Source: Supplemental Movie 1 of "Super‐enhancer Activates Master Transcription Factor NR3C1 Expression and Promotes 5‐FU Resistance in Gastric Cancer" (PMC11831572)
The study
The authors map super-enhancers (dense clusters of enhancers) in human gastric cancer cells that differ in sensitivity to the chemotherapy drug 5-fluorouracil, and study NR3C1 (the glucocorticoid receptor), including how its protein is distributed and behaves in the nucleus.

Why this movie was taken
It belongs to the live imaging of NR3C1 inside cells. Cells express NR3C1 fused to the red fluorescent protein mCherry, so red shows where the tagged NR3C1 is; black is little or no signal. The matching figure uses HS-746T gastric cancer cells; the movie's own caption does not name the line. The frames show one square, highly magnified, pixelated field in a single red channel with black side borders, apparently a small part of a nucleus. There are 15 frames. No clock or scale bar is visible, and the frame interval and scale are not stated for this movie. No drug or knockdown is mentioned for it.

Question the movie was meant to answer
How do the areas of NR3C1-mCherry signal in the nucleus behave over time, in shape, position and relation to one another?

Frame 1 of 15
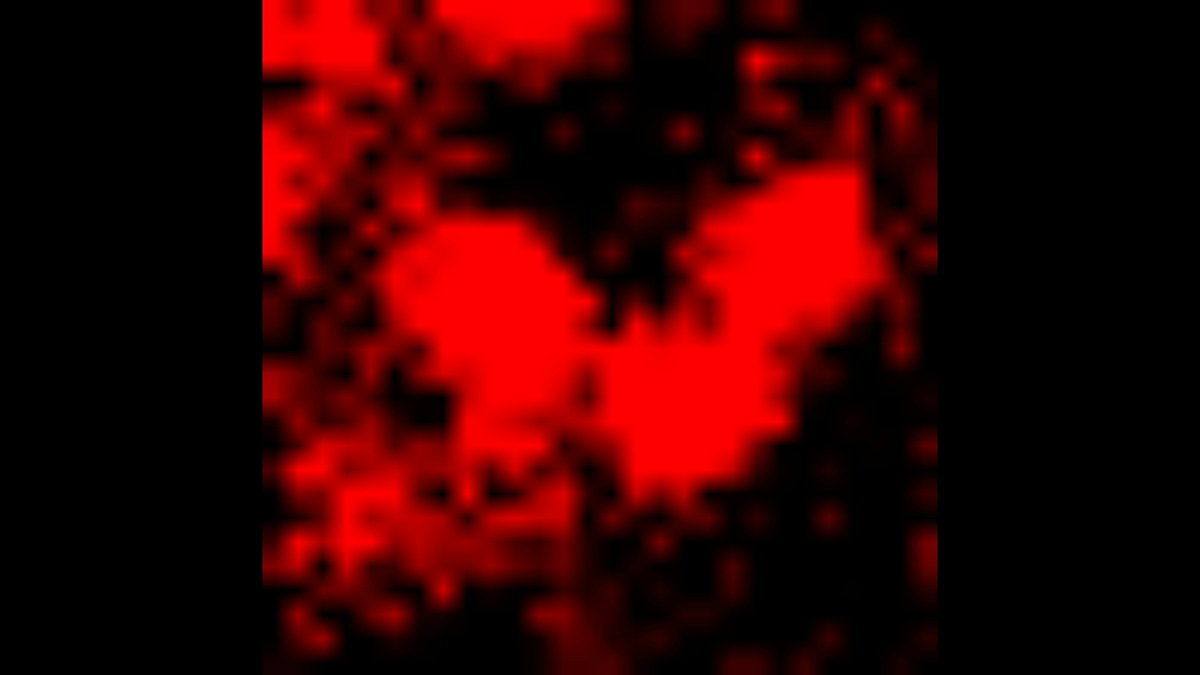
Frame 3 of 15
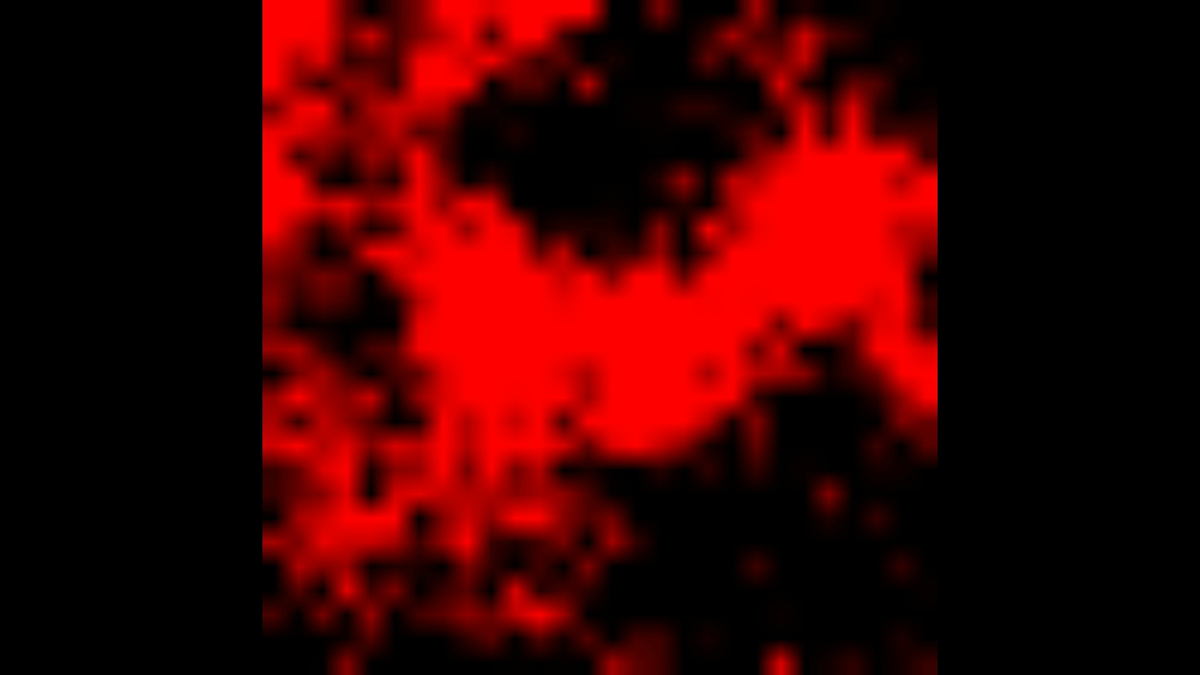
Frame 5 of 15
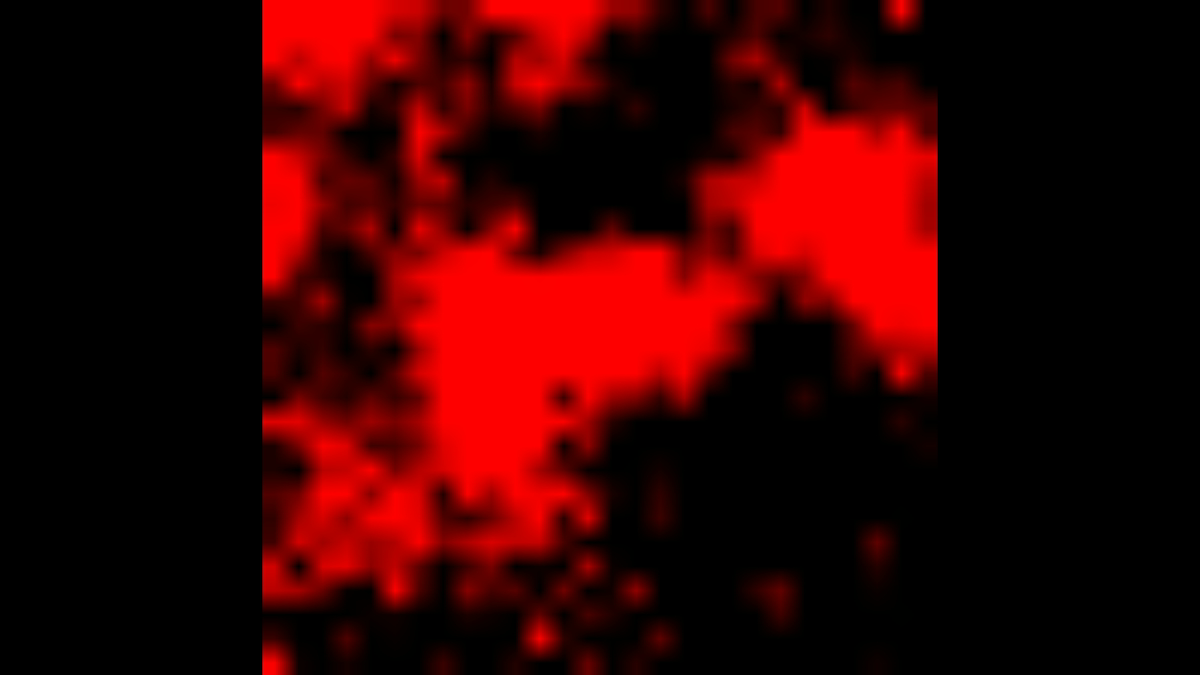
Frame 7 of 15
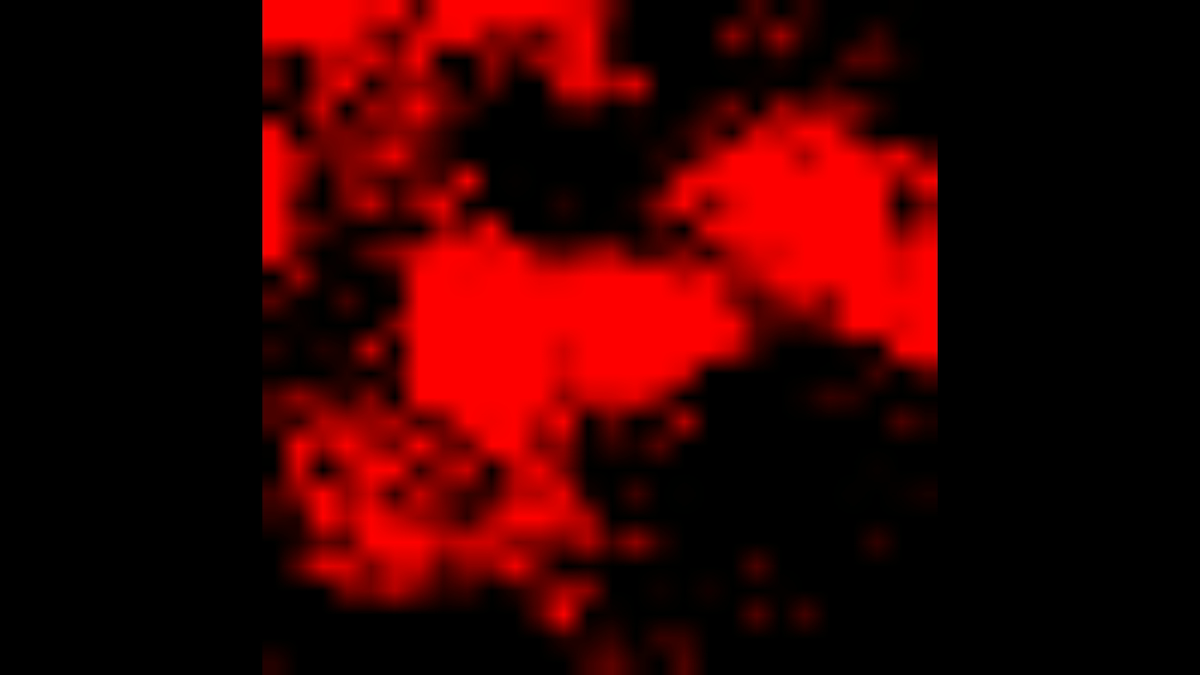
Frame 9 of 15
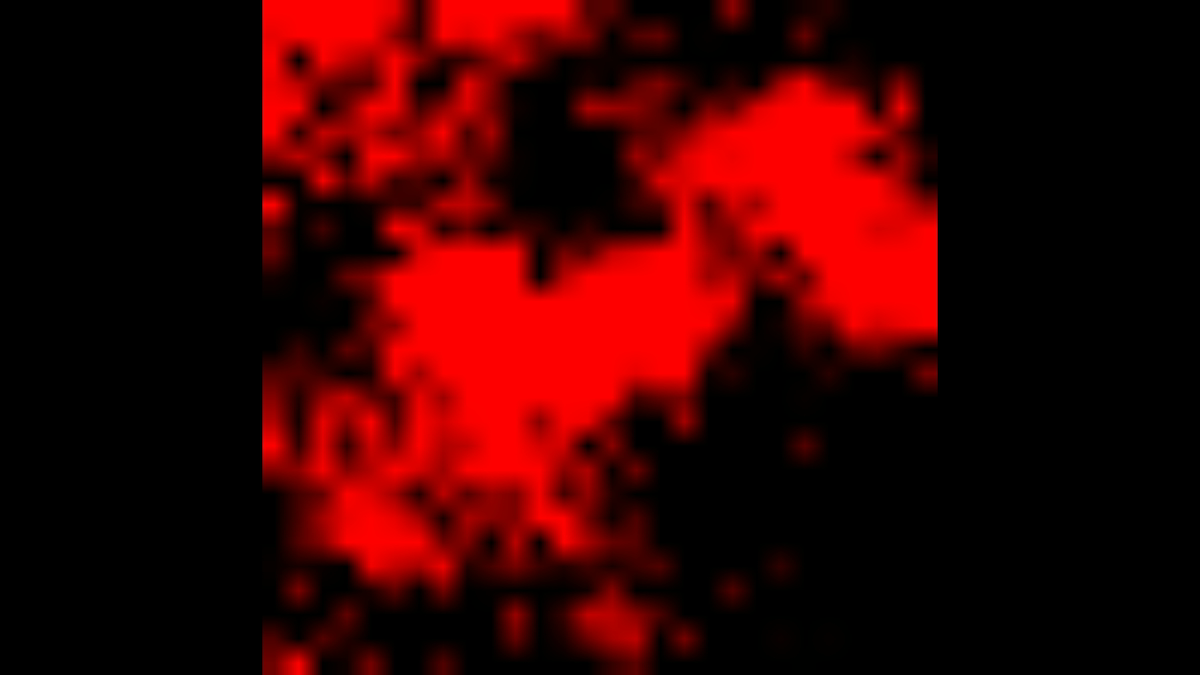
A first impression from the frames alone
The middle NR3C1 area changes partners: it leaves the body it started with and stays with the neighbour it first barely touched. Seen: in frame 1 the middle area is broadly continuous with the far arm, and a thin bridge links it to the left area. All three are connected by frame 3. By frames 4-5 its boundary with the left area has gone, and by frame 13 it has parted from the far arm. The outcome is more than one fusion plus one fission, because receptor-rich material seems to be handed from one body to another. Inference: a free liquid band would usually keep its broad original neck and round up as a whole. A choice between two contacts suggests either unequal tethering by moving chromatin or receptor rebinding at neighbouring sites, so that only the signal moves. Partner exchange could let receptor-rich regulatory sites change neighbours without dissolving. Clipped signal could hide an early boundary between the middle area and the far arm, in which case the original body was already two.

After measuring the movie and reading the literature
Receptor patches join and part; handover not shown
In the one filmed spot of a cancer cell nucleus, a bright patch of glucocorticoid receptor lying between two others ends joined to one and separated from the other, but its starting attachment is too blurred and clipped to say that it really changed partners.

Whether receptor material was handed from one body to another cannot be tested here: there is no marked subset of receptor, no DNA label and no depth, and the display is clipped. What can be tested is the shape of one event, in one field, in one of two movies.

The first reader saw a middle patch of tagged glucocorticoid receptor begin as part of the far arm, touch the left patch thinly, and end fused with the left patch and free of the arm. The end state is real. The beginning, on which 'changing partners' depends, is not secure.

The field is about 28 by 28 real pixels, with about a fifth clipped to full red. I measured each connection in every frame. The left-middle link is 2.0 pixels wide in frame 1 and 4 or more in all 14 later frames. The middle-arm link is open in all of frames 13-15 at every threshold, by two to three pixels, and in every noise-added copy of frame 13. Drift is small.

Against the story: the middle-arm link is the wider one in only 1 of 15 frames. Frame 1 does favour it at every threshold (3.2 against 2.0 pixels at the middle one), but frame 2 reverses the order and the two-frame average is nearly equal. With noise added to frame 1, the order held in 61-80% of runs. Clipping can hide a gap of about a pixel. Nor does the link end once: it is lost in frames 5-7 and 9, back in 8 and 10-12, and lost again. The middle patch has no separate peak in frames 3-7, so it cannot be followed.

The other movie shows one merger and a bridge that strengthens and weakens, but no handover. The paper cites both movies for droplets that 'fused dynamically'. Figure 4E appears to show the other movie; the figure S7B image could not be opened.

The plainest reading, untested as to cause, is receptor-rich regions near the resolution limit whose contacts come and go, on moving chromatin or in depth. The nearest paper opened reports repeated connection and splitting of RNA polymerase II clusters; fusion of glucocorticoid receptor foci has also been filmed at sub-second speed. What is left as new is small: a movie offered as fusion also contains separation. Unclipped three-dimensional imaging with a photoconverted middle patch would settle the rest.

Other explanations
1. Three areas all along, whose apparent links come from clipping, blur and out-of-plane motion (about 28%). For: if bodies are 2x brighter than the display limit, a real 0.5-1 px gap is hidden (smoothed saddle 244-253); single plane; the arm runs off the right edge. Against: M-F is cleanly open in 3 of 3 last frames, and L-M is wide in 14 of 14 frames after the first.
2. True handover: M material leaves F and joins L (about 8%). For: frame 1 favours F at every threshold; dense L+M area is similar in frames 1 and 13 (99 and 94 px). Against: the starting asymmetry is in 1 of 15 frames and survives noise in only 61-80% of runs; M cannot be tracked through 3-7; L+M ranges from 82 to 147 px, its parts depend on seeds, and clipped area is not mass.
3. Receptor rebinding, so that signal moves but material does not (about 4%). For: the paper's FRAP curve shows partial recovery over about 30 s; exchange at GR foci is fast. Against: untested; nothing here separates it from motion.
4. Stage drift or repeated frames: rejected.

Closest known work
Nearest: PMC8474054 (opened, passages). Pol II clusters on regulatory chromatin; parts 'transiently connected and separated again' over 1-2 min without droplet fusion, also seen in simulation. Same: repeated joining and parting of irregular areas. Differs: Pol II in zebrafish, slower, no named change of partner. Left as new: only that similar flicker appears for tagged NR3C1 in one field; partner exchange would be new but is not established.
PMC7268505 (opened, passages): GFP-GR foci in U2OS; five fusions in 48 sequences; a 2 um field at 0.331 s per frame; foci need chromatin. Same protein, similar scale. Differs: fused foci stayed fused and moved as one.
PMC9351496 (opened, passages): progesterone receptor condensates merge, and growth is limited by molecules escaping. Differs: no partner change in the passages read.
PMC9841400 (opened, passages): androgen receptor foci with liquid-like features; no splitting in those passages.
PMC8613291 and PMC7946874 (not opened, abstracts only): chromatin or DNA binding slows or limits fusion.

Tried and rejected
Watershed areas for M were unstable (1 to 81 px), so M was not tracked by area. A 4-connected min-cut undercounts diagonal necks, so a distance-based width was used. Seed placement was tested in frames 1, 2, 3, 12 and 13: the order of the necks never changed, so seeds do not explain the result. Drift and repeated frames were rejected. Three searches for fusion, fission or partner exchange of nuclear bodies found no partner-exchange report, but they match only titles and abstracts, so absence is weak evidence.

